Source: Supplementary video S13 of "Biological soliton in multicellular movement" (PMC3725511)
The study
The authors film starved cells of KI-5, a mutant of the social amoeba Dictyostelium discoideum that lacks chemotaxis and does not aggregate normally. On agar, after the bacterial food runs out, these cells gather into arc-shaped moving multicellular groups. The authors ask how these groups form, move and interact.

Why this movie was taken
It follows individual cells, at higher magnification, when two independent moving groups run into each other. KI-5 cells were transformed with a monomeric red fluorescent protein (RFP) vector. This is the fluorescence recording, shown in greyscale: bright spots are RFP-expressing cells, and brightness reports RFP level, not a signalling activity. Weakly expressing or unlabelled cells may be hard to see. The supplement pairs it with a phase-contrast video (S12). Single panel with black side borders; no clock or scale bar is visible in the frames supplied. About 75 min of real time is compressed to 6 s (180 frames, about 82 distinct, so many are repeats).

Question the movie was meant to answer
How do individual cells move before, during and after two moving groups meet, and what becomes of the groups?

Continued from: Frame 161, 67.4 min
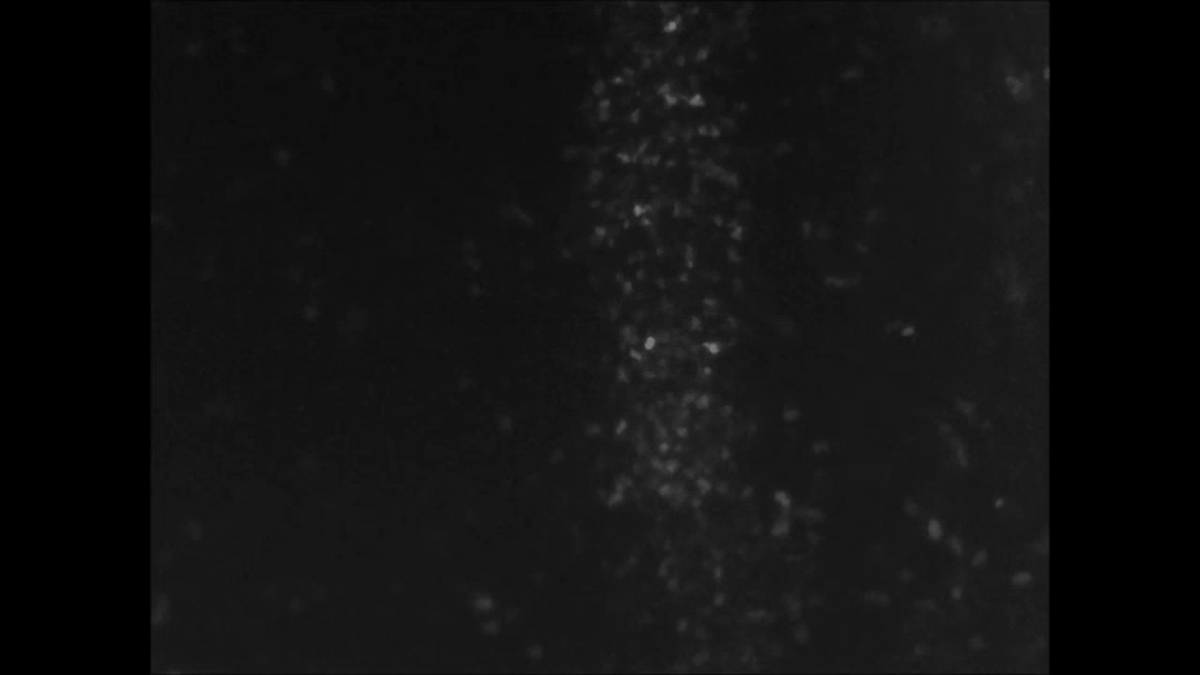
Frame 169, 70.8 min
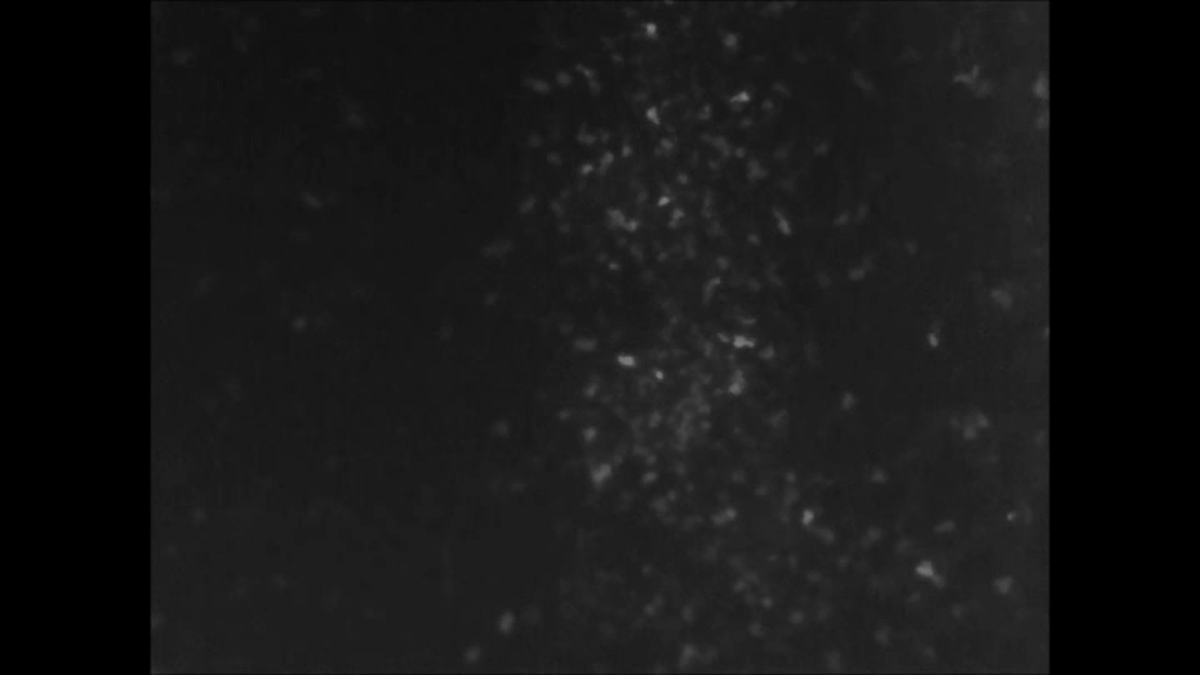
The shared band is now opening in both directions, so the two groups have not fused. Between 67.4 and 70.8 min its upper half becomes roughly one and a half times as wide and visibly sparser. Labelled cells on both rims move outward at about one body length per minute, so the pre-collision pace has returned as crowding eased. On the second group's side, two dim cells go at this speed while the bright cell that turned round goes more slowly.

The two brightest mid-band cells also part, and both came in with the second group. The one that had rounded up elongates and advances along that group's original heading, so it is passing through. Its neighbour stretches and moves the opposite way, back along its own path. Two cells with nearly the same history thus leave in opposite directions, which suggests that local contacts in the jam, rather than the group of origin alone, decide where a cell goes next.

Polarity is therefore kept in some cells and reset in others. The middle is still populated, and no two separate fronts have re-formed.

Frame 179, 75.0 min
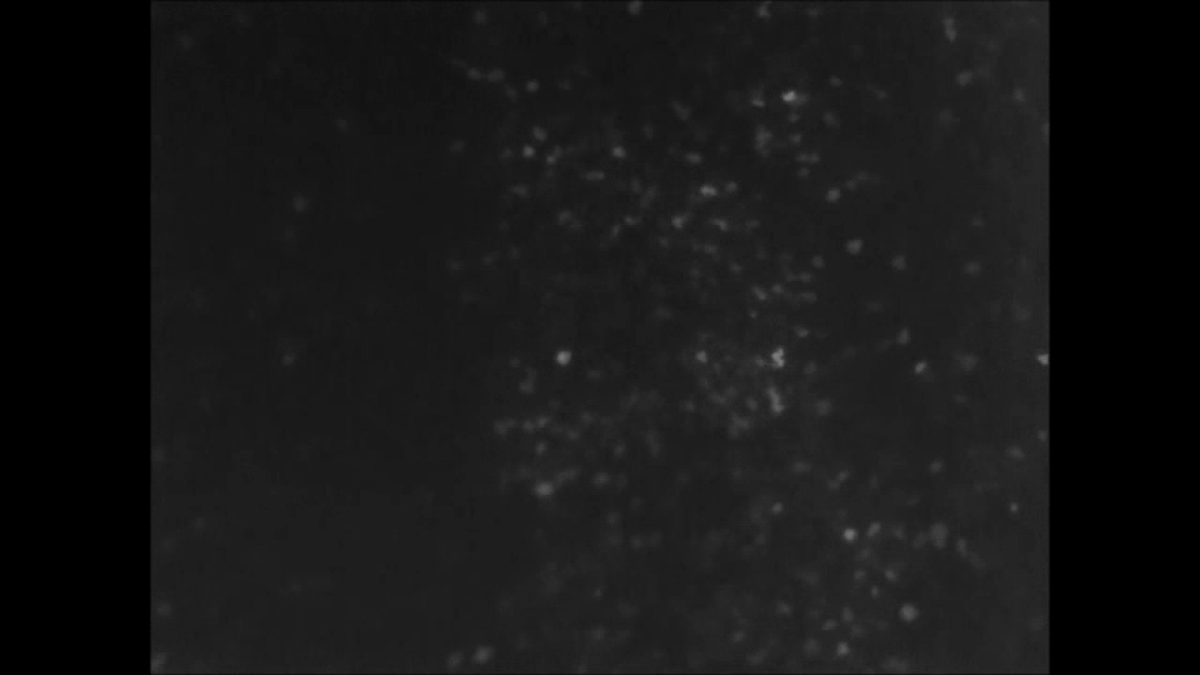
Two groups of cells are now separating on opposite sides, so the collision ends in re-emergence rather than fusion. In the lower half, the shared band splits into two clusters with a sparse gap opening between them. The upper half spreads both ways but remains partly mixed.

The cells sort by direction. One bright second-group cell crawls along its group's heading at slightly more than one body length per minute and ends on the far side, having passed through. Its former bright neighbour, also from the second group, moves the other way, as does the lower bright cell that turned round earlier, so both leave with the cluster on the side they came from. On the opposite side, the large cell recruited by the left band likewise leaves on the side it entered from. Undirected dispersal should not sort cells into two streams moving at the old pace, so it is now unlikely.

Of the four brightest cells that can be followed, one passes and three turn back. That is too few to set the proportion, but the new clusters cannot simply be the old groups. In other work, colliding bands of this mutant appear to pass through each other (PMC7213982); here the pattern may cross while some of its cells are exchanged. The emerging clusters are looser than the original groups, and whether they re-form arcs lies beyond this movie.

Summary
Starved KI-5 amoebae lack chemotaxis but still crawl, and when crowded they travel as groups with a shared heading. Contact with neighbours, probably including contact following (known in this mutant, PMC7213982), maintains that heading. Outside the groups labelled cells wander without a net direction, even though phase contrast shows that many unlabelled neighbours surround them. A dense group enters from the left from about 17–20 min, already moving inward together, and is a broad front by 25 min. By 34 min it is a band with its own rear, and a looser second group is arriving from the opposite side. Both crawl inward at about one body length per minute, the second slightly more slowly, with no visible slowing before their fringes meet near 55 min. At first the two streams move into each other (54–58 min). The cells then jam: they pack into one narrow band, heap into thick ridges seen in phase contrast, and between about 62 and 65 min make almost no net progress. From 65 min cells leave, on both sides by 66–67 min and at the old pace by 71 min. By 75 min two looser clusters are separating in the lower half, while the upper half remains partly mixed.

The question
The movie answers largely. Before contact, cells within each group share a heading but change neighbours and shape (25–46 min; see 43.4 min). During contact they first interleave, then stall for several minutes, many moving along the band (59–65 min; see 63.2 and 65.3 min). Afterwards cells move apart in two opposite streams, so the groups re-emerge rather than fuse (70.8–75.0 min). Individual cells do not all pass through. Of the four brightest cells that can be followed from before to after, one second-group cell passes, two other second-group cells turn back, and a cell recruited by the left band also turns back. With one image per minute, a shared label and only four traced cells, the overall proportion is unknown. Whether the clusters re-form coherent arcs is not shown.

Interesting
1. Most scattered cells ahead of the fronts do not adopt the group heading, but two do after close contact: one near 37.5 min with the second group, and a large cell near 44–45 min when a left-band member reaches its rear. The ground behind the left band is left with about half as many labelled cells, so it gathers cells. Confidence is moderate, as hidden neighbours are possible. Test by mixing labelled single cells with groups, and with adhesion mutants.

2. Cells look smaller in the groups than outside, and smallest in the jam (63.2 min), when phase contrast shows raised ridges. Piling up probably lets two bands share so narrow a space, and may be what stalls them. Confidence is moderate for piling, low for its effect. Test with a membrane marker and confocal volumes.

3. Two bright neighbours of the second group leave the jam in opposite directions (67.4–75.0 min). Contacts in the crowd may reset polarity in some cells and not in others, so a group could emerge with exchanged members. Confidence is high that some cells reverse, low for how many and why. Test with two-colour groups, front and rear polarity reporters, and longer filming.

